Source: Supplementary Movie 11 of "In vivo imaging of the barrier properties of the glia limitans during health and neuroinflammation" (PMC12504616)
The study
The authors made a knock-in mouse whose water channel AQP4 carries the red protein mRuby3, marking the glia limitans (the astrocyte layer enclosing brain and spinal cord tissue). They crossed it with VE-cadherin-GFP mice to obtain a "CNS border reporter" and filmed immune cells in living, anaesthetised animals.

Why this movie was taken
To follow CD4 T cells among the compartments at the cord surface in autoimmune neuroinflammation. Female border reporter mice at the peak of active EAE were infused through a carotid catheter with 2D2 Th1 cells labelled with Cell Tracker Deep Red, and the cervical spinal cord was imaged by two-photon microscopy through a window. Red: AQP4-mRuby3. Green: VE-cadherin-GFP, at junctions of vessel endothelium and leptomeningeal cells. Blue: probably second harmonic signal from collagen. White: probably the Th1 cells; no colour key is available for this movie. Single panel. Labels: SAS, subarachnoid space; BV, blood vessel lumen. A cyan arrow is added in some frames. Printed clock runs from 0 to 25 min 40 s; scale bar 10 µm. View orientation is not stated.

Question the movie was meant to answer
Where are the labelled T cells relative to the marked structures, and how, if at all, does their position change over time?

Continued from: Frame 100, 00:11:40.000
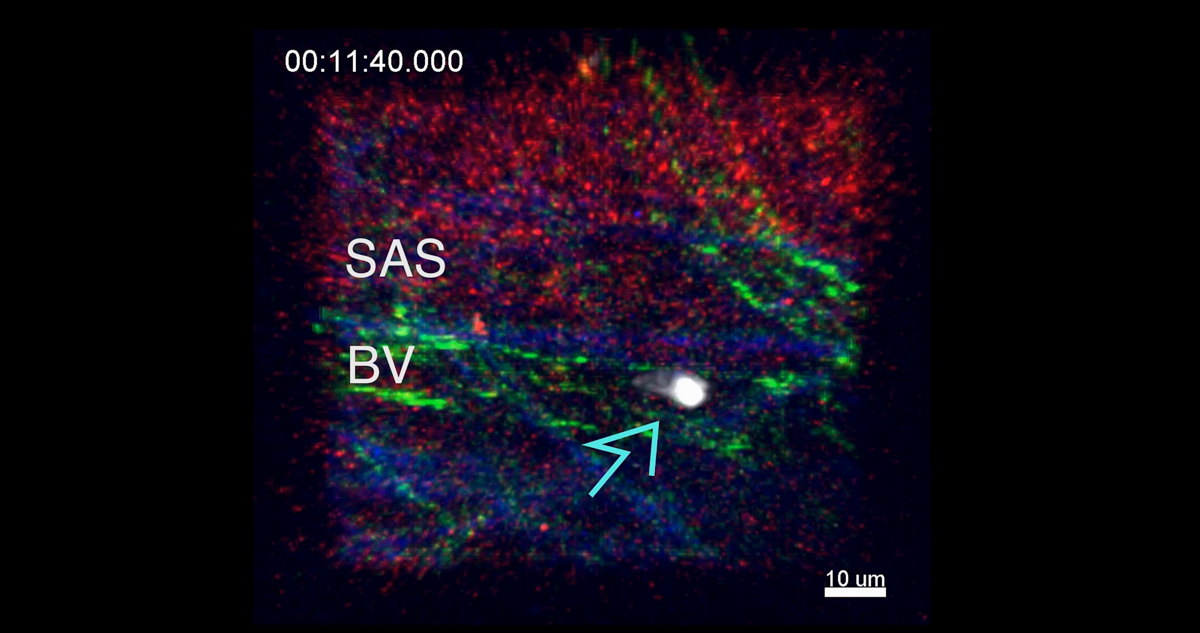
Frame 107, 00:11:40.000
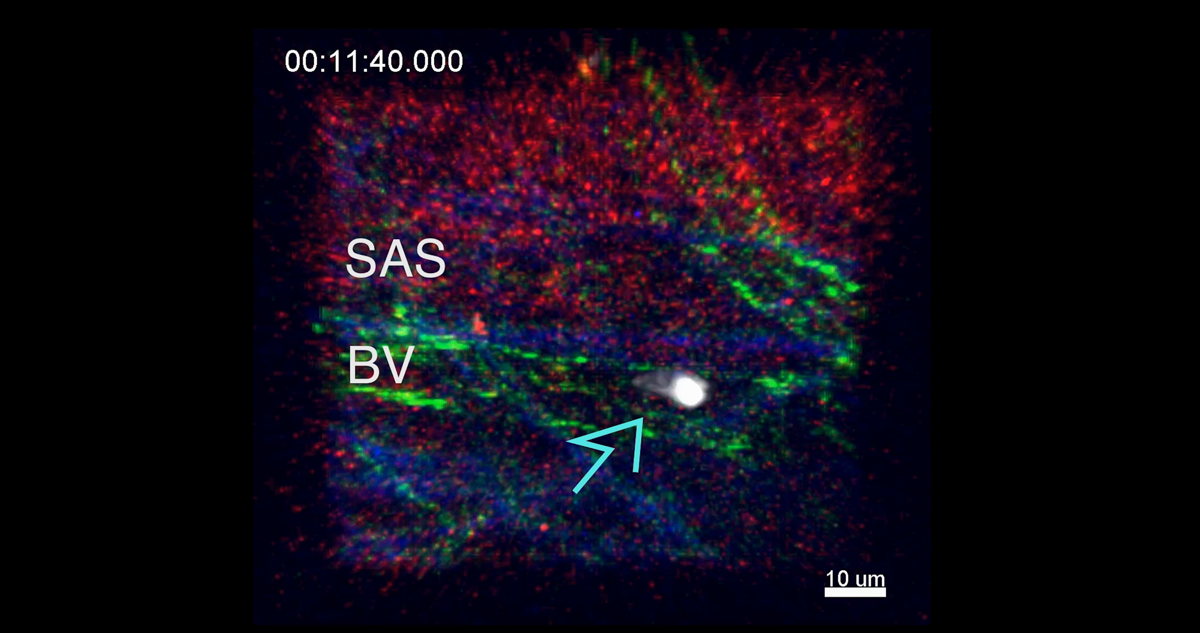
No biological time has passed: the clock still reads 11 min 40 s, and the probable Th1 cell, the VE-cadherin junctions and the AQP4-rich astrocyte border are unchanged. Only the authors' arrow has shifted, by 2 to 3 µm along the vessel, so the cell's crawling speed and sideways shift need no revision.

The held image does show how the cell is organised. Its process is much dimmer than its rounded body, as expected if a thin sheet of cytoplasm holds less dye than the thick part around the nucleus, though part of the process may lie at another depth. The process points along the vessel and stays on the lumen side of the SAS-facing VE-cadherin line and collagen, so nothing suggests that the cell is pushing through the wall. Crawling T cells in other studies often search inflamed endothelium for a permissive exit site, which may be what this one is doing.

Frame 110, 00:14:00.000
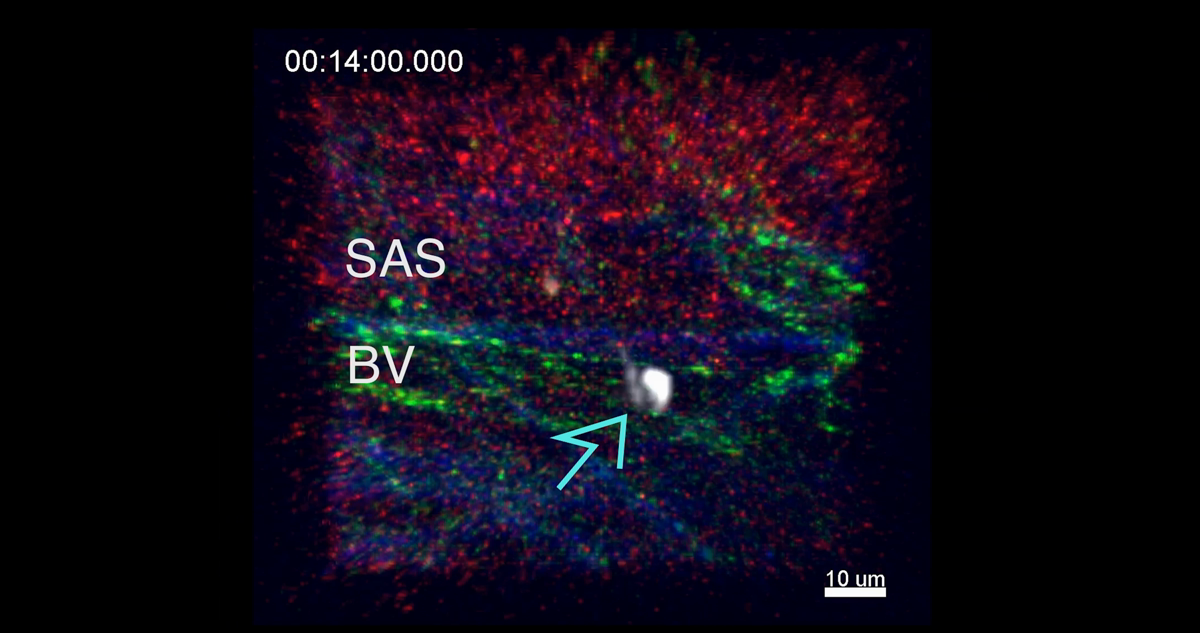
The probable Th1 cell has slowed and turned its leading process toward the SAS. Its body advanced only about 5 µm along the vessel in 140 seconds, roughly 2 µm/min or half the previous rate. The process, which had pointed along the vessel, now lies across it, with a dim, broad part beside the body and a thin tip reaching the collagen band at the SAS-facing wall. This fits a crawling T cell that has rebuilt its actin-driven front to probe the wall, perhaps at a possible exit site.

The tip now overlaps or passes the faint VE-cadherin line by 1 to 2 µm. A protrusion outside the vessel has been used in other work to mark the start of diapedesis [PMC5387098], but this tip could still lie above or below the wall. The brighter body remains between the VE-cadherin lines, so the cell has not crossed.

A small signal overlapping AQP4-mRuby3 now lies in the SAS, within about 3 µm of where a speck was seen at 2:20, 4:40 and 9:20, so it is probably the same resident object rather than the signal that had been by the wall.

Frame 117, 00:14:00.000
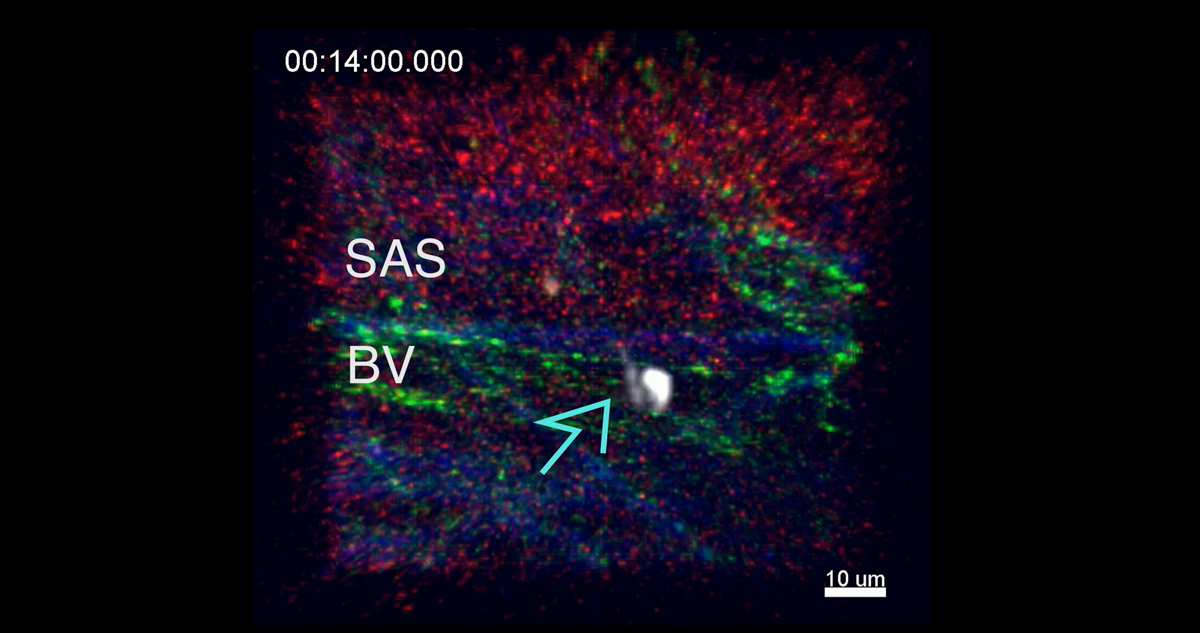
No biological time has passed: the clock still reads 14 min, and the probable Th1 cell, its process, the SAS signal, the VE-cadherin junctions and the AQP4-rich border are unchanged. Only the authors' arrow has moved, by 3 to 4 µm, so the persistence of the process at the wall does not yet show a stable hold there.

The process is a dim, broad part against the cell body, narrowing to a tip about 1 µm wide at the SAS-facing wall. That could be a front narrowing as it probes the endothelium, although a dimmer second cell lying alongside is not excluded. VE-cadherin is faint where the tip meets the wall, but its patchy signal cannot show whether the tip is at a junction or over an endothelial cell body. In other studies, T cells crossing endothelium squeeze the nucleus through after the front. A body that narrows and follows the tip would therefore favour crossing, while withdrawal of the tip and renewed crawling would favour probing.

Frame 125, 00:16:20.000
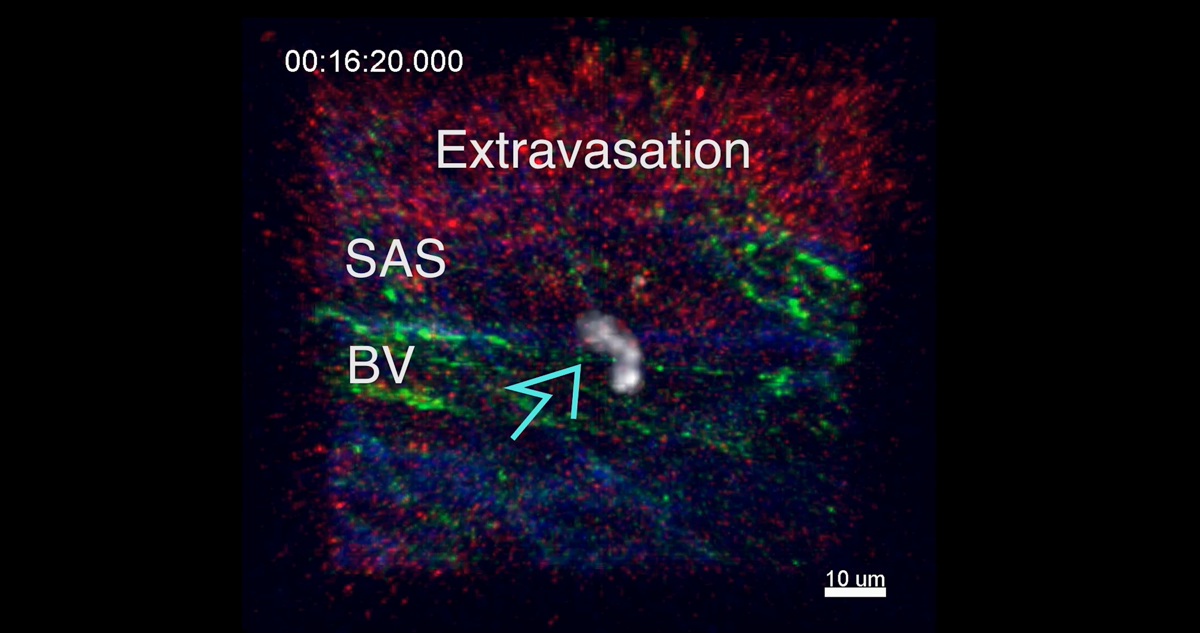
The probable Th1 cell has stopped crawling along the lumen and is now most likely crossing the SAS-facing wall, the step the authors label extravasation. In 140 seconds its rounded body has been drawn into a curved column about 14 µm long and 4 to 5 µm wide. One end remains between the VE-cadherin lines, while the other overlaps the wall's collagen and reaches a few micrometres into the SAS.

The front extends where the thin tip had touched the wall, and the body has narrowed and followed it, which favours crossing over probing. Dye-filled cytoplasm now fills the former process, while the brightest part remains on the lumen side, so the rear has probably not followed yet. The nucleus is unlabelled, so its passage is inferred.

VE-cadherin is too patchy here to show whether junctions opened or the cell went through an endothelial cell. The column looks continuous, but two touching cells, or overlap in depth, are not fully excluded. The AQP4-rich border is still well ahead of the cell.

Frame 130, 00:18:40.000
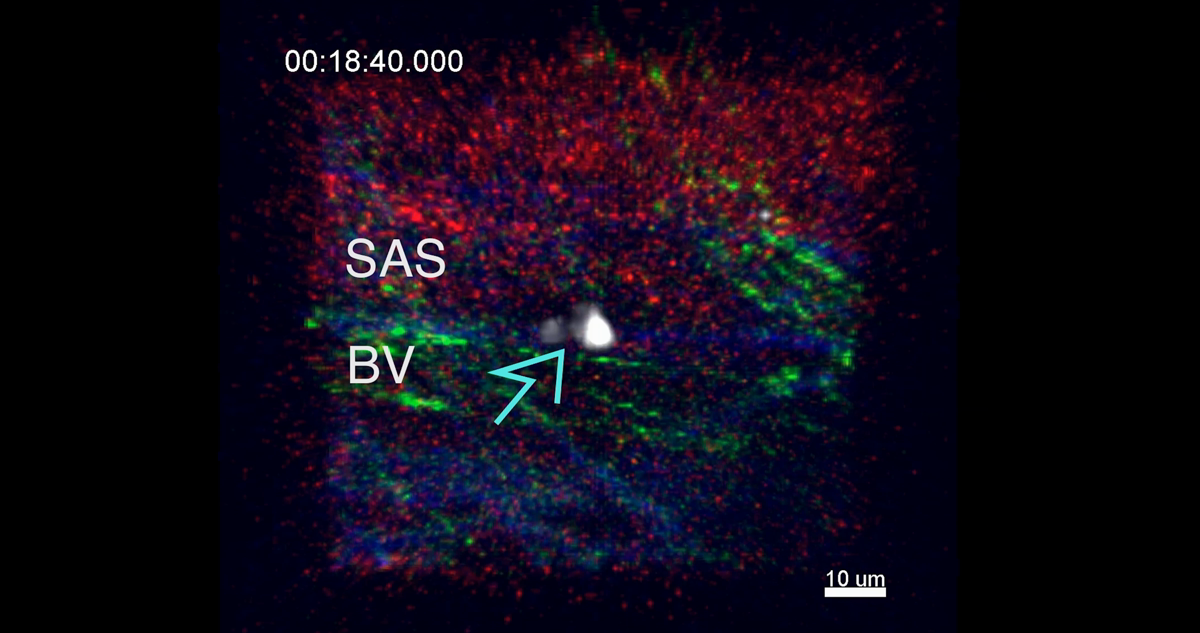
The probable Th1 cell has most likely pulled its rear out of the vessel and finished crossing the endothelium. In 140 seconds its brightest part moved about 9 µm toward the SAS, while the front gained little ground, so the column shortened into a compact body about 5 µm wide. This fits actomyosin contraction at the rear squeezing the nucleus and remaining cytoplasm through, although neither is labelled.

The body now lies on the SAS side of the faint VE-cadherin line and overlaps the wall's collagen. It is therefore probably just outside the endothelium, still against the vessel, rather than free in the fluid. Compaction of the dye, or a better depth, could explain its greater brightness.

A dim lobe beside the body and a fainter patch about 8 µm away along the wall may be a new front, but the patch could be a separate cell or fragment. The AQP4-rich border is still roughly 10 µm or more away, and the cell has not reached it.

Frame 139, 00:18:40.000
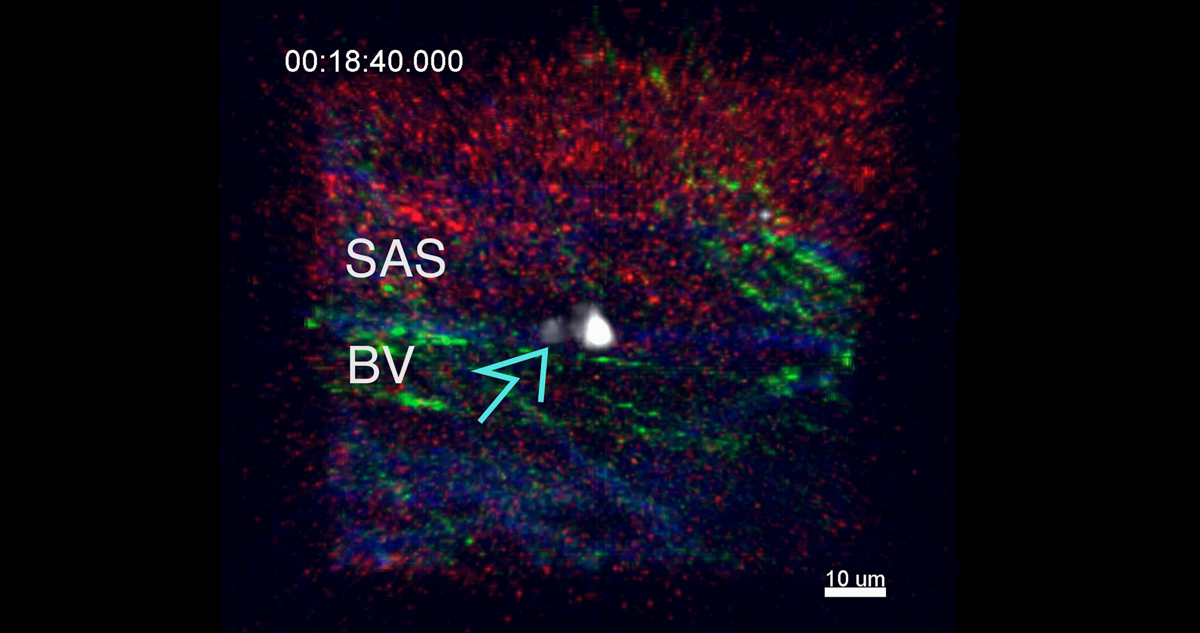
No biological time has passed: the clock still reads 18 min 40 s, and the probable Th1 cell, the VE-cadherin junctions and the AQP4-rich astrocyte border are unchanged. Only the authors' arrow has moved, by 2 to 3 µm along the vessel, so the cell's position against the outside of the wall cannot yet be read as a lasting hold there.

The dim lobe and the fainter patch lie on the side toward which the cell was crawling inside the lumen. If they are its new front, the cell may be turning to crawl along the outer vessel surface rather than heading straight for the astrocyte border. In other studies, T cells that have left leptomeningeal vessels often crawl on their outer surface, where they can meet antigen-presenting phagocytes. A body that next moves toward the patch would support a front, while a patch that moves independently would favour a second cell or fragment.

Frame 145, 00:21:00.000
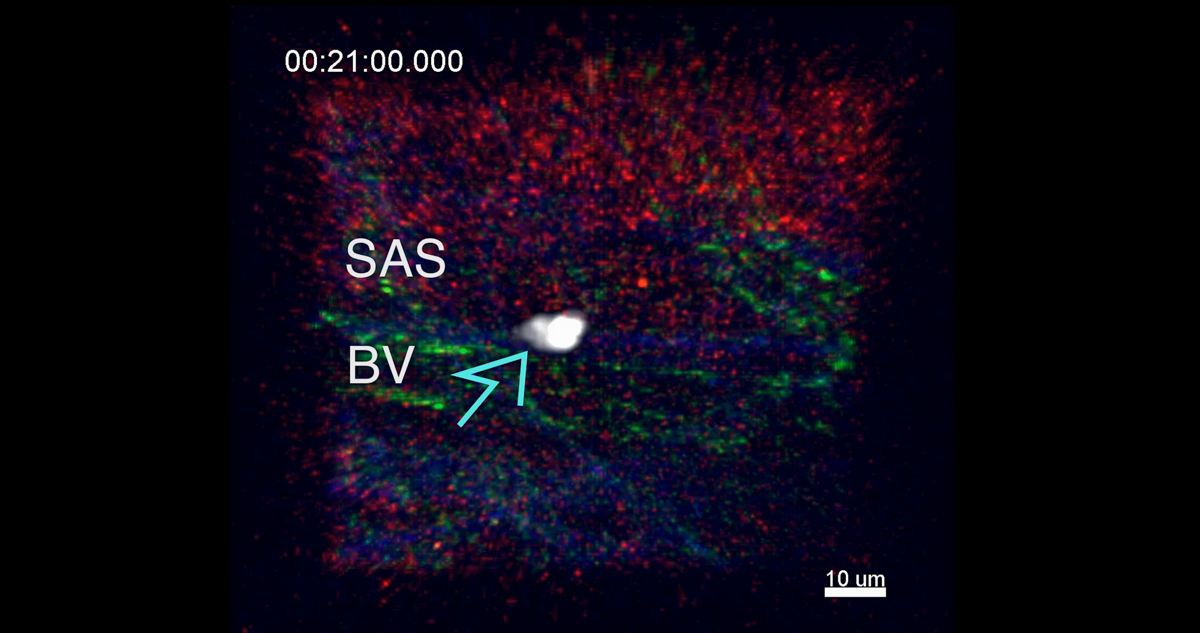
The probable Th1 cell has probably left its exit site and begun crawling along the outside of the vessel. Its bright body moved about 5.5 µm in 140 seconds, roughly 2.4 µm/min, parallel to the wall and in the direction it had travelled inside the lumen. The dim lobe and patch that lay ahead have given way to one tapered process continuous with the body, its tip about 4 to 5 µm farther on. This supports their being the cell's new front, although a second cell now touching it remains possible.

The body stays over the wall's collagen, on the SAS side of the nearby VE-cadherin line, which itself shifted less than 2 µm. The cell therefore probably keeps hold of the outer vessel surface, perhaps through integrins binding matrix, rather than drifting in the fluid. It gained no ground toward the AQP4-rich astrocyte border. Being slower than its early luminal crawl could reflect recovery from squeezing through, or a different substrate.

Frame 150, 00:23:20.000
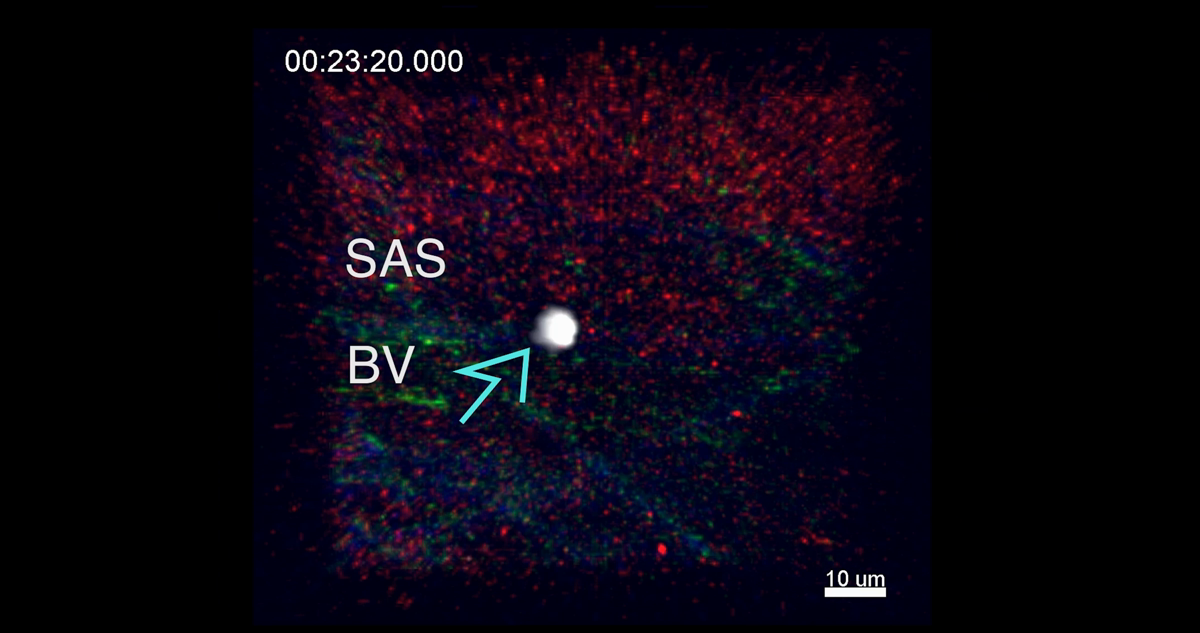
The probable Th1 cell has paused on the outside of the vessel and drawn in its leading process. Over 140 seconds its bright body moved less than about 1 µm, compared with about 5.5 µm in the previous interval. The tapered front withdrew about 3 µm, so the cell shortened from roughly 12 to 8 µm and became nearly round, with a dim rim and small bulge remaining on the former leading side. This fits disassembly of the actin-driven front, although a process tilted out of depth could also look shorter.

VE-cadherin-GFP has dimmed over the last two intervals, along the vessel and more strongly in strands far from the cell, and AQP4-mRuby3 has dimmed less, while the cell stays bright. This points to a change in depth or imaging quality, not to junctions opening at the exit site.

T cells in other studies often alternate crawling with pauses, and can stop and round up when they recognise antigen on a presenting cell. No such partner is labelled here, so the cause is a guess. The reading of outer-surface crawling rests on one step only. Loss of the extension as the body stayed put slightly favours its being part of this cell. The cell has neither re-entered the vessel nor approached the AQP4-rich astrocyte border.

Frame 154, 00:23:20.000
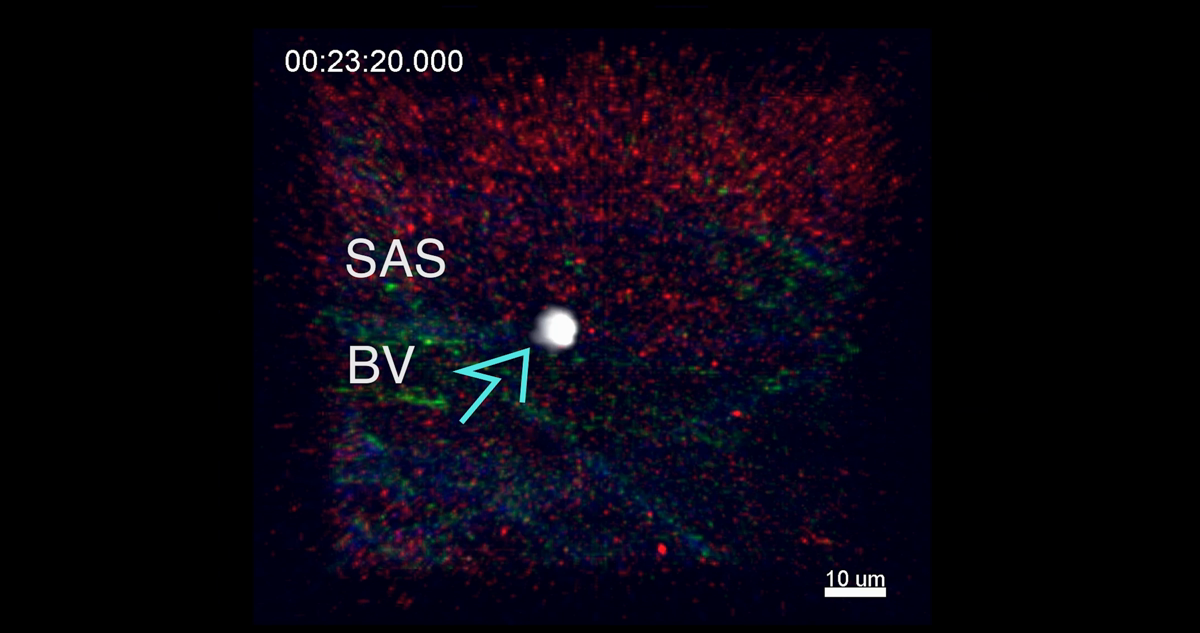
No biological time has passed: the clock still reads 23 min 20 s, and the probable Th1 cell, the VE-cadherin junctions and the AQP4-rich astrocyte border are all unchanged. The cell's apparent stillness therefore does not lengthen the pause, which still rests on a single 140-second interval.

The rounded shape leaves several states open. The cell may be between crawling steps, held by a presenting cell that is not labelled, or losing its grip on the outer vessel surface. In other EAE studies, leptomeningeal T cells can detach into the cerebrospinal fluid, while integrin binding and antigen recognition help keep them attached. At the next recorded time, a new process with renewed displacement would favour a brief pause, and a round cell in the same place would favour a longer hold. Disappearance would fit detachment, but also movement out of the imaged depth.

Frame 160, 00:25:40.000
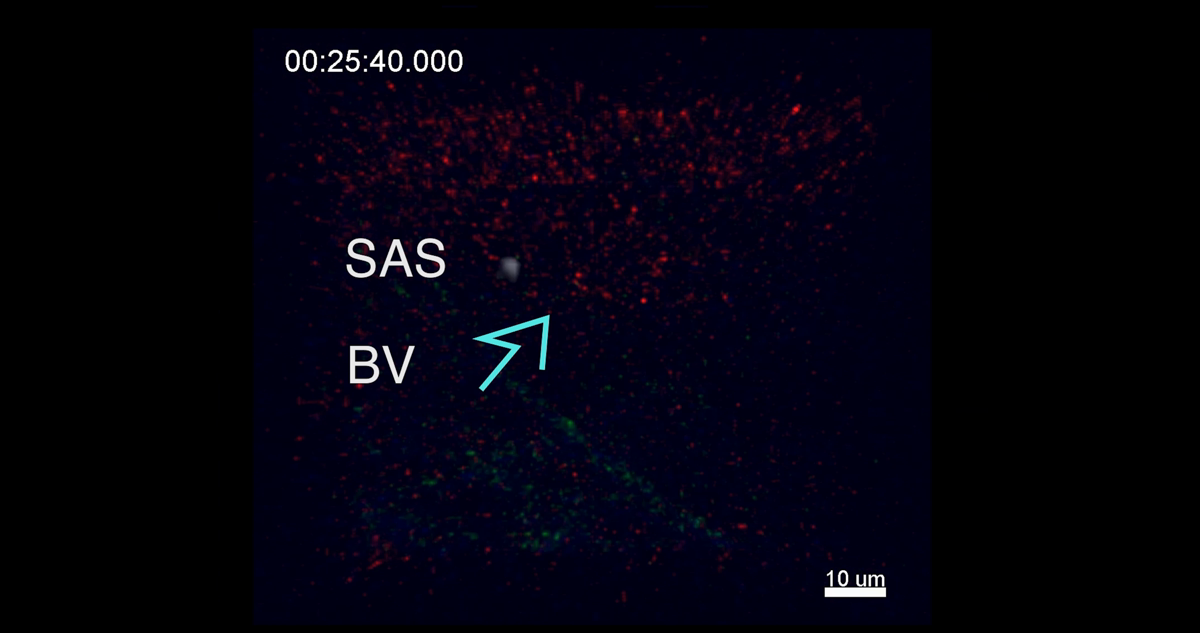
The probable Th1 cell may have left the outer vessel surface for the SAS, ending its pause, but this last time point cannot prove it. The bright round body is gone from the wall, and a dim signal only 3 to 4 µm wide lies about 13 µm away, farther from the vessel and onward in the direction the cell had been crawling. If it is the same cell, it averaged at least 5 µm/min, possible for crawling or for detachment and drift in cerebrospinal fluid; Th1 cells in the SAS of EAE mice averaged about 3.8 µm/min elsewhere [PMC10151683]. The onward position fits the same cell, but it could equally be part of another cell or a fragment.

AQP4-mRuby3, VE-cadherin-GFP and collagen signals all faded sharply together, continuing a dimming already under way, so a depth shift or poorer imaging probably explains much of the change, rather than barrier loss or dye leakage. The part of the diagonal VE-cadherin strand beyond the vessel that can still be matched moved about 1 µm or less, so sideways tissue shift alone is an unlikely explanation, though the SAS-facing wall is too faint to check.

The signal remains outside the dense AQP4 band. The movie therefore supports probable exit from the vessel, but shows no entry into cord tissue.

